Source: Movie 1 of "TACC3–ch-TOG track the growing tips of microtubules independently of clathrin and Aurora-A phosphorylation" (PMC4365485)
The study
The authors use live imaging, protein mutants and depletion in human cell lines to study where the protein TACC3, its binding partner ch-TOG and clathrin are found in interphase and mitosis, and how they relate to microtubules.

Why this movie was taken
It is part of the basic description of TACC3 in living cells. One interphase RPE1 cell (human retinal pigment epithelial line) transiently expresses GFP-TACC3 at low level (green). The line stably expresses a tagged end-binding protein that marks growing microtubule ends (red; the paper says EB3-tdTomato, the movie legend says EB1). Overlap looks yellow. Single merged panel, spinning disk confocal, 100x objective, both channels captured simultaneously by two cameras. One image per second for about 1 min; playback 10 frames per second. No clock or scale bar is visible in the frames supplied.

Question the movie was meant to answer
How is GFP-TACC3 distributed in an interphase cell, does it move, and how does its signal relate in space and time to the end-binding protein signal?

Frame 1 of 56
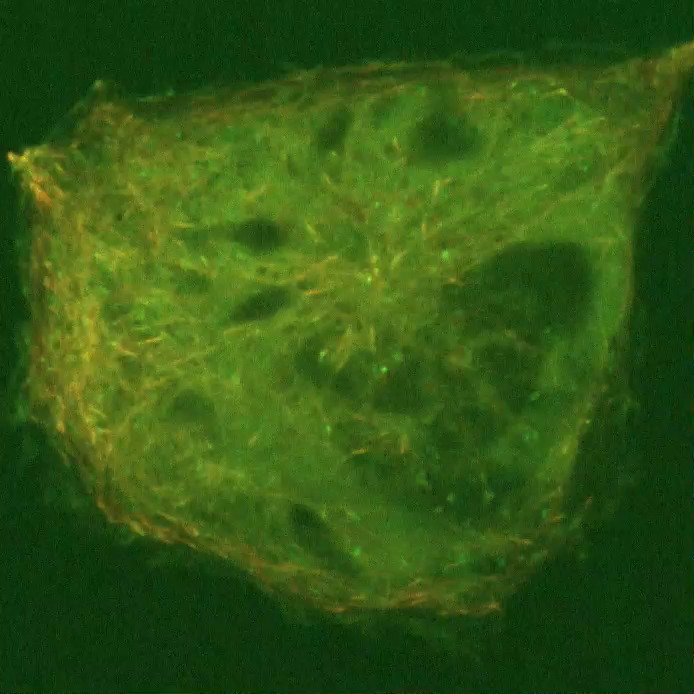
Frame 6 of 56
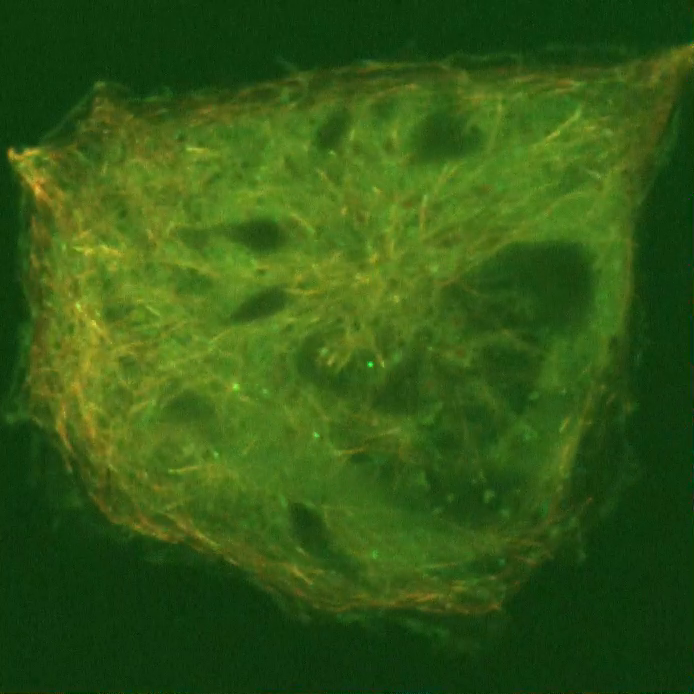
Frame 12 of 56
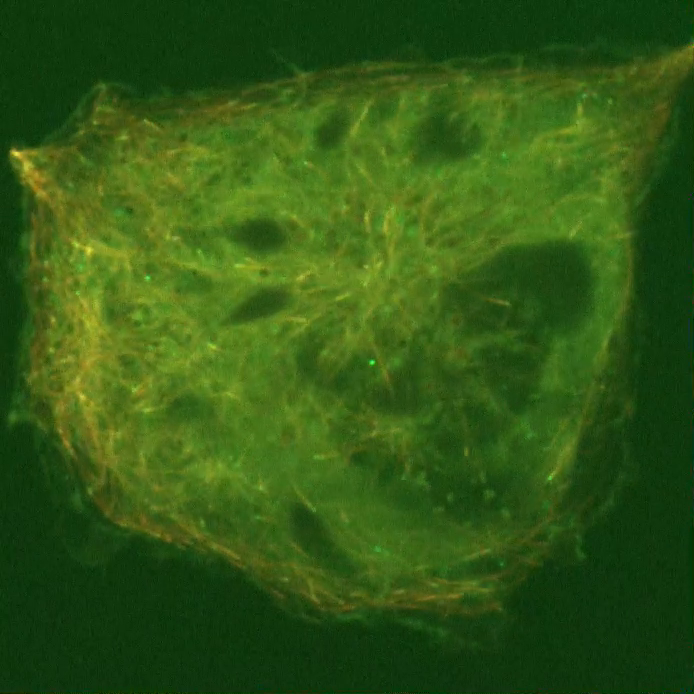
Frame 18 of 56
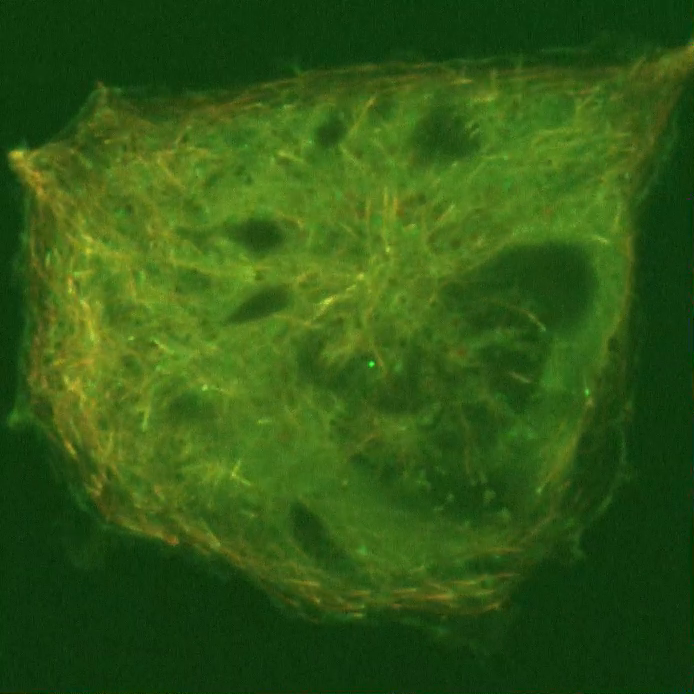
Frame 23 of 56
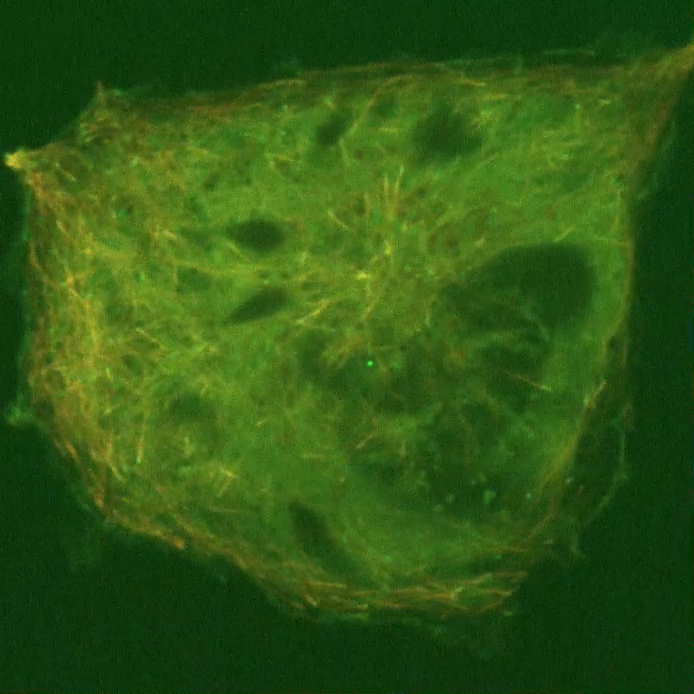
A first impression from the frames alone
TACC3 sits slightly ahead of the end-binding signal on moving comets, in all growth directions. Seen in frames: many individual comets have a TACC3-richer front and an end-binding-richer body. The earlier notes averaged about 200 moving comets and found the same order for left, right, up and down growth, while stationary structures align between channels. One fixed camera offset cannot lead in opposite directions. Established: ch-TOG-family polymerases occupy the extreme plus end ahead of EB proteins. Inference: TACC3 is held in the polymerase zone and not on the EB-binding lattice, so simple co-localisation with EB comets would understate its position.

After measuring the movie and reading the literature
TACC3 rides ahead of EB3 on growing microtubules
In the one interphase cell filmed, the protein TACC3 lies on average slightly in front of the end-binding protein on moving microtubule ends, whichever way they grow; the source paper already reports this.

Microtubules grow at their plus ends. End-binding (EB) proteins coat a stretch behind the tip, while polymerases such as ch-TOG work at the tip itself. The reader saw TACC3 in front of the EB signal on moving comets in all directions and inferred that it is held in the polymerase zone.

First, what could not be tested: raw camera data, swapped cameras, free GFP and mutants are not among the movies, and the true distance cannot be read from a merged, compressed file.

The order of the two proteins can be read. In this one interphase cell, TACC3's centroid lies ahead of EB's on 169 of 197 moving comets and behind on 28. By direction it is ahead on 53 of 63 growing right, 50 of 56 left, 27 of 36 down and 39 of 42 up. Stationary spots show no shift. Much of this is EB's longer tail, so I measured the front edge separately: TACC3 is ahead on 150 of 195, though for downward comets the shift is not different from zero. In this file the peaks themselves almost coincide.

A direction-independent lead rules out a fixed camera offset, but not a delay between colours, which the reader did not consider. A one-frame delay would give a larger lead of the same kind. The authors captured both colours at once, and the lead does not grow with comet speed. Video compression might also delay colour, so I gave both colours identical motion and re-encoded them: no lead appeared in 10 of 10 encodings.

The mitotic movie agrees on average (180 of 262), but less cleanly: its front edge is ahead on only 148 of 237, and its first frame shows no lead. The third movie has one colour.

The cause is not visible here; it comes from the paper. Figure 1 is titled 'TACC3 is a +TIP that tracks plus-ends of microtubules ahead of EB3', uses this cell and plots a 229 nm lead, with cameras aligned on beads. Tracking survives EB1/EB3 depletion and is lost in two mutants that cannot bind ch-TOG. The model figure draws TACC3-ch-TOG at the tip with EBs behind. The authors say 229 nm is probably too large. Earlier work put ch-TOG about 100 nm ahead of EB1 in HeLa cells.

The finding is real on average in this cell, explained by the paper, and not new.

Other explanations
1. Fixed camera offset. For: two cameras; the static peak is 1 px off in Movie 2. Against: lead is forward in 4 of 4 directions in both movies by centroid, stationary spots show none, beads used. The Movie 2 stationary control has only 14 spots (±0.36 px) and is uninformative. Probability <0.01.
2. Time delay between channels. For: leads in every direction; a one-frame-late copy gives 1.65 px, so roughly a third of a frame would be enough (inference). Against: simultaneous capture is stated; the lead does not rise with speed (rho 0.02, p=0.83), though the speed range is narrow and tail length may also vary; shrinking tips keep TACC3. Probability 0.02.
3. Codec colour lag. For: a half-frame-late mix gives 0.73 px, close to the real value; in Movie 2 frame 1 shows no lead (-0.09±0.45, 11 of 21). Against: 10 of 10 re-encoded nulls give no lead; main frame 31 has 24 of 27 ahead; Movie 2 frame 31 has 16 of 20. The original encoder is unknown, and the nulls carry less independent colour motion than real data. Probability 0.02 for the sign.
4. Shared position, only a longer EB tail. For: back edge differs by 1.30 px, front by 0.28; peaks nearly coincide in this file. Against: front edge ahead on 150 of 195; separate peaks in Fig. 1B. Probability 0.04 as the whole account.

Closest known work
Nearest opened: PMC4365485 (source; opened): same cell, claim and mechanism. Left as new: only a direction-resolved check on its compressed movie.
PMC3520847 (opened by passages): ch-TOG about 100 nm ahead of EB1 in interphase HeLa cells; same geometry, for the partner protein.
PMC5312526 (opened by passages): recalls that TACC3 and XMAP215 co-localise co-dependently at the extreme plus end in growth cones; no offset seen in passages read.
Nwagbara 2014 (not opened; quoted by source): xTACC3 500 nm ahead of EB1 in frog growth cones.
PMC4200520 (listed in a check, not opened): structure of the XTACC3-XMAP215 complex.

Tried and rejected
Per-comet peak distance: mostly below a pixel and compressed by colour mixing. Unmixing gave no reliable distance. Whole-image spatial cross-correlation cannot show a lead when comets go all ways. Single-frame codec check: informative at main frame 31, too few comets at frame 1, no lead at Movie 2 frame 1; replaced by re-encoded nulls. Movie 2 by direction with TACC3 detection is inconsistent: right peak offset 0.02±0.34, left cross-correlation -0.21±0.35. My first report called the lead 'as large at frame 1'; with 7 comets that was too strong. Scripts in checks failed.

